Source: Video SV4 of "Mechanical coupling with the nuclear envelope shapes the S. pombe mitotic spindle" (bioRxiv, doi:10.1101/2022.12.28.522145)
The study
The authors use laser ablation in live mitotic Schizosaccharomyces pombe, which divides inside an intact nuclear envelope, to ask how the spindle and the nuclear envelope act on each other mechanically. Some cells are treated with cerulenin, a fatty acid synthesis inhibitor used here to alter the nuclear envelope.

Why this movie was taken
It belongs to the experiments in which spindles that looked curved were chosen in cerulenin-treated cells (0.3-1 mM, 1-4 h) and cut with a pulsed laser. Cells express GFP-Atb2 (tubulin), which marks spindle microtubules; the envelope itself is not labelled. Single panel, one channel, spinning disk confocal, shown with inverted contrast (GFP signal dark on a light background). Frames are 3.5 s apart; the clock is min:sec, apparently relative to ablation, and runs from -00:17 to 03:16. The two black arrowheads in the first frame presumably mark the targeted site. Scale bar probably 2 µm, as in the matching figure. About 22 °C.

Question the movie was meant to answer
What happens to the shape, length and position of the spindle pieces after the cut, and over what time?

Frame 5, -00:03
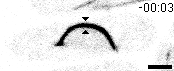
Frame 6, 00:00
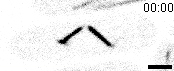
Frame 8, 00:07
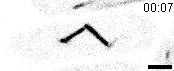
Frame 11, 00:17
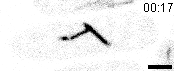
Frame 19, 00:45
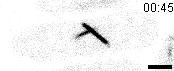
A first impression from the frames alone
The dense outer end stays near the original pole site while the shaft pulls away from it. Seen: a weak-signal gap opens between the shaft and the dense outer piece from about 00:10. The piece stays within roughly 0.3 µm of its place, lies at a different angle from the shaft and disappears by 00:42, while the shaft's outer end moves inward. Faint signal sometimes spans the gap. Inference: either an astral bundle, held in the cytoplasm or at the cortex, breaks off a pole that retreats with the shaft, or the spindle microtubules detach from a pole left behind. The notes favour the first. The second would mean the minus-end attachment failed under inward force. The later spot at the shaft's outer end, which apparently nucleates again, supports the first reading.

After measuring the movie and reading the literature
Cut bent spindle leaves its outer end behind
In one cut, bent yeast spindle, the dense outer end of one half stayed behind for about 20 seconds while the rest moved inward; that stub was almost as bright as the spindle shaft, so it may be spindle base rather than an ordinary astral bundle, but no pole marker was present to tell.

The deciding test, a pole marker in z-stacks, cannot be run here, and the event was seen in one cell: 1 of 1 cut cerulenin-bent spindles, 0 of 2 other cut spindles (SV1, SV2).

A spindle bent under cerulenin was cut at its crown. The first reader saw the dense outer end of the left half stay near its old site while the shaft pulled away. That separation is real. The gap opens at the kink where a near-horizontal foot met the shaft; its ridge signal falls from 164 to 45-57 between frames 10 and 16, against 14-18 in empty cytoplasm. The piece keeps nearly the same total signal for 21 s, drops to a third in frame 17 and is gone in frame 18. The shaft's outer end meanwhile retreats about 0.75 µm. Two corrections: the piece drifts sideways 0.4-0.5 µm, and the gap keeps about 36% of the shaft's signal.

The first reader favoured a shed astral bundle, because a spot later sits at the shaft's outer end. The spot is there, at the nuclear edge, with a short hook in frames 37-42, and probably is the pole. But it does not say where the pole was at 00:10-00:35: a pole that had stayed out and then snapped back would end in the same place. No such retraction is tracked.

Brightness argues for spindle base. The stub's cross-section is 0.92 of the shaft's, and 2.8 times this cell's other astral tail; it exceeds all four astral tails measured in three movies. My earlier figure of 4-6 times was too high. Normal astral bundles hold about one microtubule (PMC6468777). Diffuse signal also links stub and nucleus in frames 14-18, though out-of-focus microtubules would look alike.

Against it: the foot already stuck out beyond the kink before the cut, the nuclear haze below the gap ends near the shaft's end, and SV3's brightest astral frames reach about 0.4 of their shaft. I put a pole-side stub at about 40%, a thick shed astral bundle at 33%, and a continuous bundle bowing out of focus at 22%. The last stays open because uncut SV3 also shows a dense end beyond a dim stretch.

Fig. 2D shows the piece at 0:14 and 0:28 without mention; Supp. Fig. 3 shows pole labelling only for SV1. By inference, pole separation in this cell changes by close to 1 µm with the end chosen. Cause, force and any link to cerulenin are untested.

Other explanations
1. Thick astral bundle shed in the cytoplasm while the pole retreats with the shaft (about 33%). For: the pre-cut foot beyond the kink; nuclear haze edge coincides with the shaft end in frames 18-22; a spot sits there from frame 24 at the nuclear edge with a short hook in frames 37-42; in SV3 a kinked pole with tails follows a collapsing half. Against: 2.8 times this cell's other astral tail; nearly constant signal for 21 s without shortening. The late spot does not decide: a pole that snapped back about 1 µm at frames 16-18 would end there too. No retraction track is seen, only a faint remnant at x about 65 in frame 17.
2. One continuous bundle bowing out of the single focal plane (about 22%). For: residual gap signal of 36% of the shaft, broader than the earlier ridge; diffuse light above the gap; SV3 dim stretch in an uncut spindle. Against: the gap widens steadily as the shaft end moves; the stub then goes in one or two frames.
3. Drift, bleaching or display artefact (under 5%): flat background, steady stub signal.

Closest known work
Nearest for the event: the source preprint itself, whose Fig. 2D shows the piece without comment.
Nearest other paper opened: PMC12871194 (passages read; same microscope set-up, cerulenin and optical trap): same treatment and force on poles, reports fewer microtubules and slower elongation, and says nearly all spindle minus ends are embedded at the poles; the passages returned describe no stub. PMC6468777 (passages read): astral bundles of about 1 +/- 1 microtubule; brightness reference, no cutting.
Search openings only, not opened: PMC9018073, PMC4813296, PMC1993828.
Left as new: one description, with measurements, of a spindle-bright outer stub separating from a cut half. Seven searches of titles and abstracts (39 were eight in all) returned no match; older laser-cutting papers cited by the source were not found or opened.

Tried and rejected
Stub 4-6 times the astral tail: withdrawn, 2.8 times by perpendicular profiles. Late spot as proof that the pole went with the shaft: rejected, a snapped-back pole fits too. Sharpness of the shaft's outer end: frame 13 about as sharp as frame 20, no verdict. Nuclear haze as an early boundary marker: falls from about 25 to 5.5 counts at the cut and recovers slowly, weak before about frame 12. Stub tubulin reappearing in the nucleus: haze rises gradually, no step at frames 16-18. SV3 end spot as a full repeat: rejected, it reads 358 against a shaft of 831-1088 and the spindle was uncut.

